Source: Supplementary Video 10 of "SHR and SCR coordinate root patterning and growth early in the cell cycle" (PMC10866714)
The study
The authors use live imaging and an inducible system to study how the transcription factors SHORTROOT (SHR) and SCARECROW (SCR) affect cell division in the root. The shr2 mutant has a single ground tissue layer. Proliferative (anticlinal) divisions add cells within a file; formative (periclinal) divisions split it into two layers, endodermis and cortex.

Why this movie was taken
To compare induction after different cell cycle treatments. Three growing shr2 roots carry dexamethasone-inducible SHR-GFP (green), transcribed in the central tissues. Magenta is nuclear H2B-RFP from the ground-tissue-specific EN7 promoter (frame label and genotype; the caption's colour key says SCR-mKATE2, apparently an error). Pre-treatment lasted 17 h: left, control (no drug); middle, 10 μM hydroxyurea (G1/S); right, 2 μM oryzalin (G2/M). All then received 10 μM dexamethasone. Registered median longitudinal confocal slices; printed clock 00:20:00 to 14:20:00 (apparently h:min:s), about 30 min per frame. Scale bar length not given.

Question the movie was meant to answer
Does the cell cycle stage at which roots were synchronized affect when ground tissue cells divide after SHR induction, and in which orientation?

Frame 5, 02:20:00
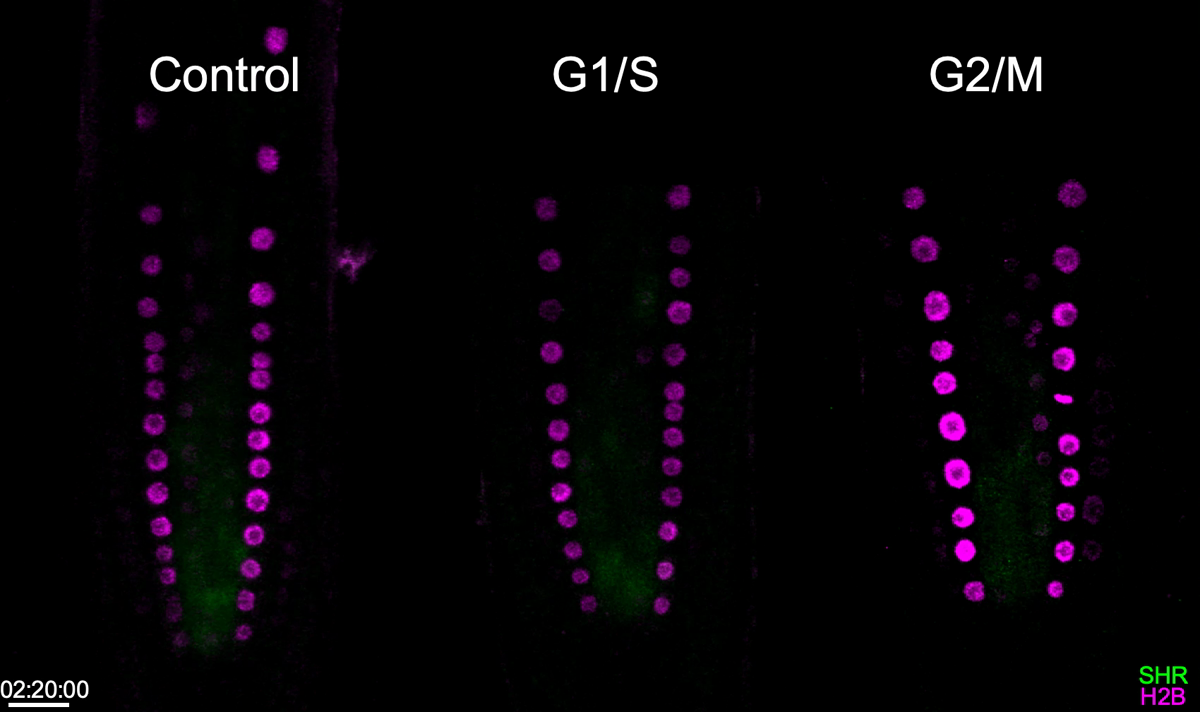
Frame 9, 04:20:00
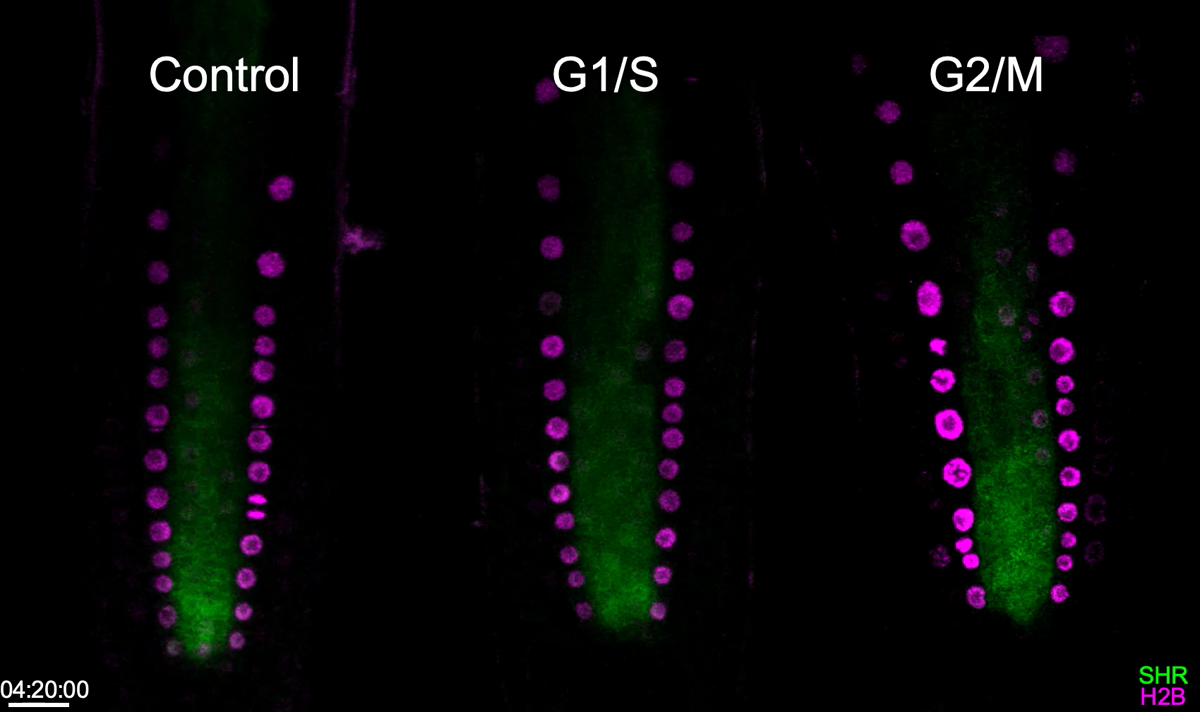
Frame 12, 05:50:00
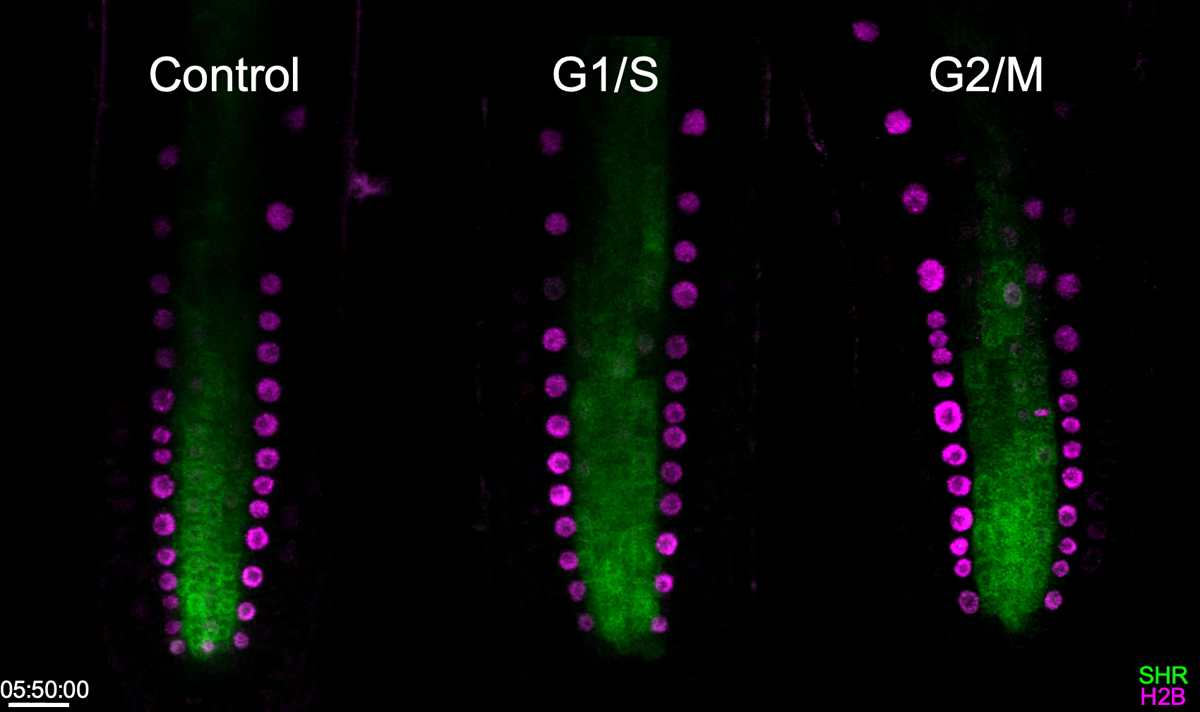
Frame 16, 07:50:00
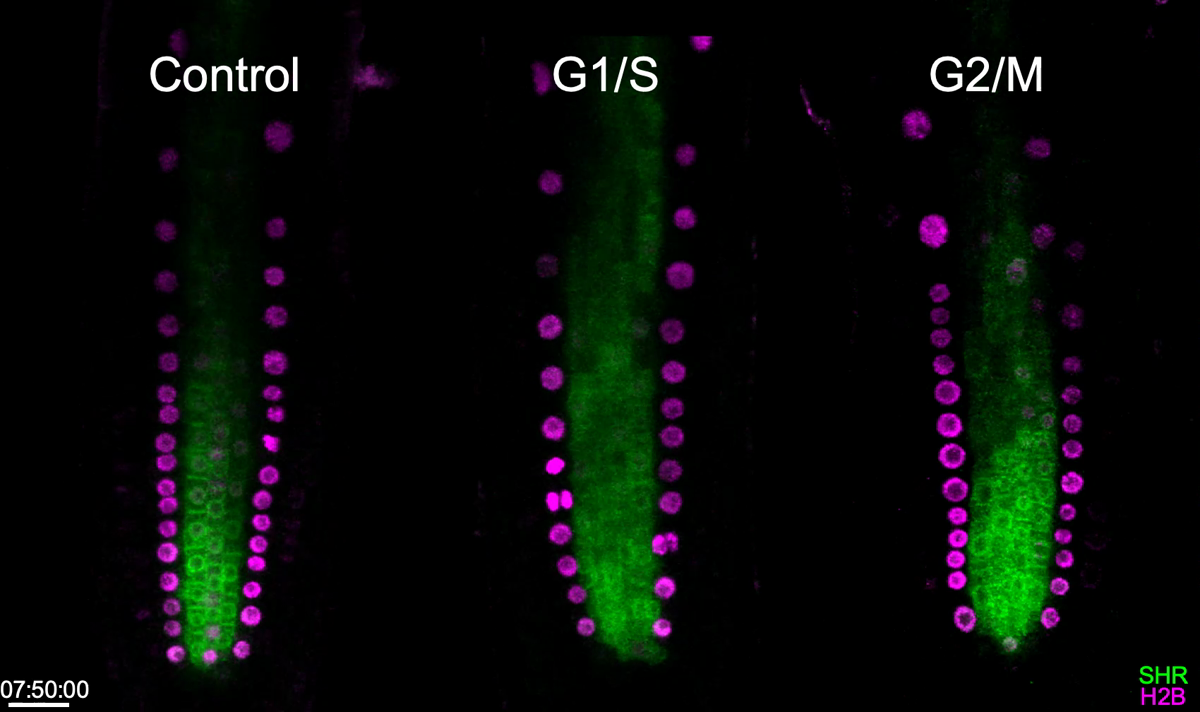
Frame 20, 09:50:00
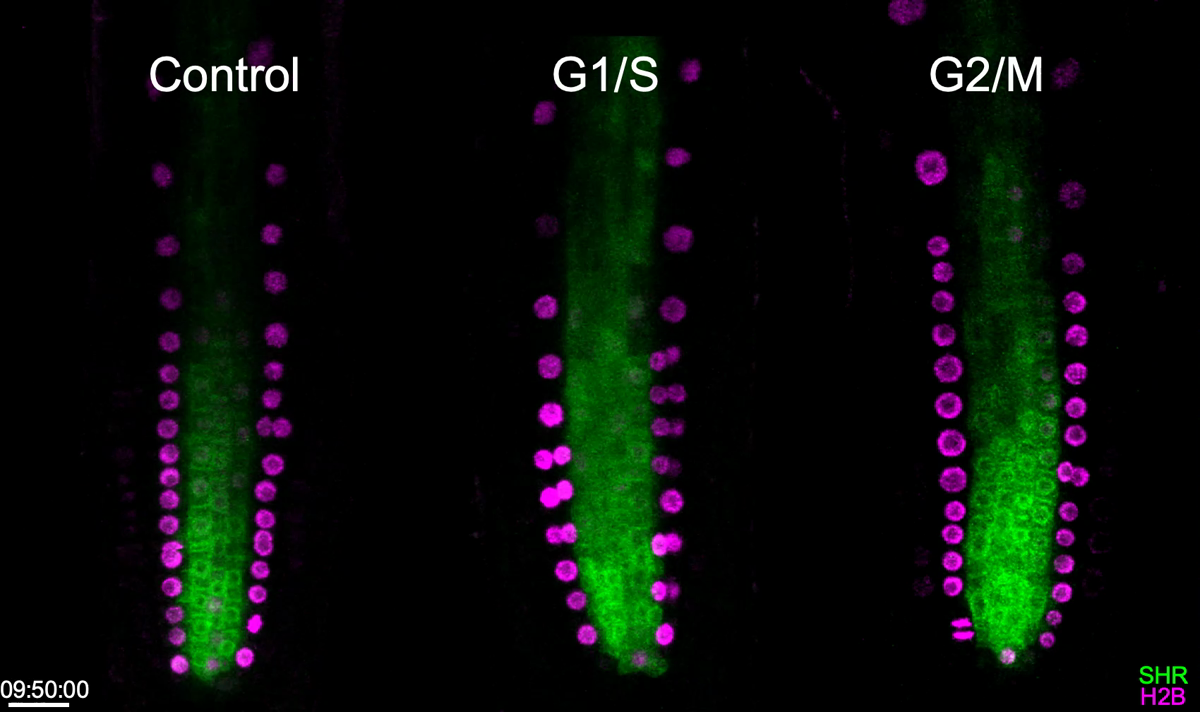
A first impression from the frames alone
Formative division follows a faint rise and fall of nuclear SHR, with little left at mitosis. Seen: faint nuclear SHR-GFP appears at about 02:20 to 02:50, peaks at about 04:20 to 06:20 and declines before or as chromatin condenses at 07:20, while stele SHR keeps rising. A late divider repeats this order (strong at 12:20, weak at 13:20, side by side at 13:50). Inference: a brief low dose early in the cycle may set orientation, and SHR may then be degraded or exported before mitosis. The fall while the source rises is the unexplained part, although rising H2B-RFP in the overlay could mask weak GFP.

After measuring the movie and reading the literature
Root regulator SHR leaves nuclei around division
The plant root regulator SHORTROOT builds up in ground tissue nuclei and then drops steeply around the time the cell divides, whichever way it divides; the source paper and its review file already show and discuss this.

SHORTROOT (SHR) is made in the central root tissues and moves into the neighbouring ground tissue, where it collects in nuclei. The first reader saw it rise and fall before division in hydroxyurea-treated cells while the source kept brightening. With the green channel separated, this holds. Two left-file cells climb from 3-5 to 28-29 at 04:20, hold 14-23 until 06:50, fall to 14 and 7 at 07:20 and 2-3 in mitosis; the stele beside them rises. The late divider gives 20, 21, 9, 3. Green survives in other nuclei with saturated H2B, so masking is excluded.

Nothing here tests cause: there is no envelope marker, no true volume, no cycle reporter and no degradation test.

There are two patterns. The slow decline from an early peak is variable: 3 of 10 dividers stay at peak until 1.5 h before mitosis, and in 7 of 10 the estimated total is still at least 80% of maximum an hour before, so dilution by nuclear growth may account for part of it. Three cells lose total GFP earlier, and one cell declines without dividing. The steep drop is common: 10 of 10 scored dividers of this one root are low at mitosis (mean 0.20 of peak) and below half of peak one frame before.

The drop repeats in Video 3, 4 of 4 cells, where the GFP-only panel shows the boxed cell going from 116 to 9 in 1.5 h. It is not a mark of formative fate: 4 of 4 anticlinal dividers with enough GFP, three control and one oryzalin, drop as well. In low-dex Video 5 the rise and fall follows a fading source.

Whether loss starts before chromatin condenses is mixed. At least 3 of 4 Video 3 cells and 3 of 6 control or oryzalin cells fall beforehand; 3 of those 6 are flat until condensation. Some HU cells one frame before are already prophase-like.

The paper already has the phenomenon. Fig. 1d,f,g and Extended Data Figs 1a,b and 8 plot transient peaks and the drop at division. In the Peer Review File a reviewer asks about both the early dip and the mitotic disappearance; the authors call the dip irrelevant to orientation, and point to dilution at envelope breakdown and earlier MG132 work. That low, early SHR sets orientation is the paper's central claim. Fig. 3e-h and Extended Data Figs 6b and 7 show the HU roots without SHR traces, so only the HU traces are additional. An envelope marker with minute-scale imaging would decide: loss only after breakdown would refute active clearance.

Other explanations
1. Bright H2B masks weak GFP: rejected. Channel separated; H2B-saturated nuclei carry GFP; GFP-only panel repeats the drop. Below 2%.
2. Bleaching or defocus: unlikely; stele GFP and H2B rise alongside. About 3%.
3. Dilution at nuclear envelope breakdown (authors' partial suggestion). For: in 3 of 6 scored control/oryzalin dividers GFP was flat in the last frame before condensation (R578 25, 26, then 11; L531 20, 21, then 13; R440 10, 11, then 5). Against: 3 of 6 fell one to three frames earlier (R542, R469, oryzalin L517), as did Video 3 cells before visible condensation: last-frame value 0.23, 0.49, 0.59 of maximum in three, and about 0.17 in a fourth that may already be condensing. About 40% as sole cause of the final drop.
4. Regulated degradation or export from G2/prophase: would explain the early part; untested. The authors cite MG132 work in which SHR-GFP did not rise. About 30%.
5. Less SHR entering from the stele late in the cycle, with turnover: would fit the non-dividing cell; untested. About 25%.
6. A signature of formative fate: about 3%; 4 of 4 anticlinal dividers with signal drop too.
(3-5 can act together.)

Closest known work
PMC10866714 (opened; the source paper): same phenomenon, same SHR construct, plus native SHR-GFP in the CEI. Left over: no SHR traces are plotted for the HU roots, and no mitosis-aligned average. 
Cruz-Ramirez et al. 2012 Cell (not found, not opened): as described by the authors in the review file, saw SHR and SCR fall at mitosis; MG132 raised SCR-GFP but not SHR-GFP. 
PMC4946880 (abstract opening only): SHR mobility and SCR binding; no mitotic loss in the part seen. 
PMC3841101 (abstract opening only): SCR-RBR in the QC; different question.

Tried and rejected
H2B masking. Repeated frames in the HU panel: none, but control and oryzalin panels freeze. Bleaching/defocus. Early peak as a rule: fails in 3 of 10. Specific to formative division: fails, 4 of 4 anticlinal dividers with signal also drop. Pre-condensation loss as a rule: fails in 3 of 6 control/oryzalin cells. Oryzalin cells mostly divided before usable GFP (e.g. L552 at 2-3), and control L458 was too dim (7 to 4). Boxed cell at frame 55 reads 45 in a check because the window touches the drawn box; a check gives 9. Tracks after division follow one daughter and can switch, so no post-mitotic lineage values are claimed. Video 8 not scorable.

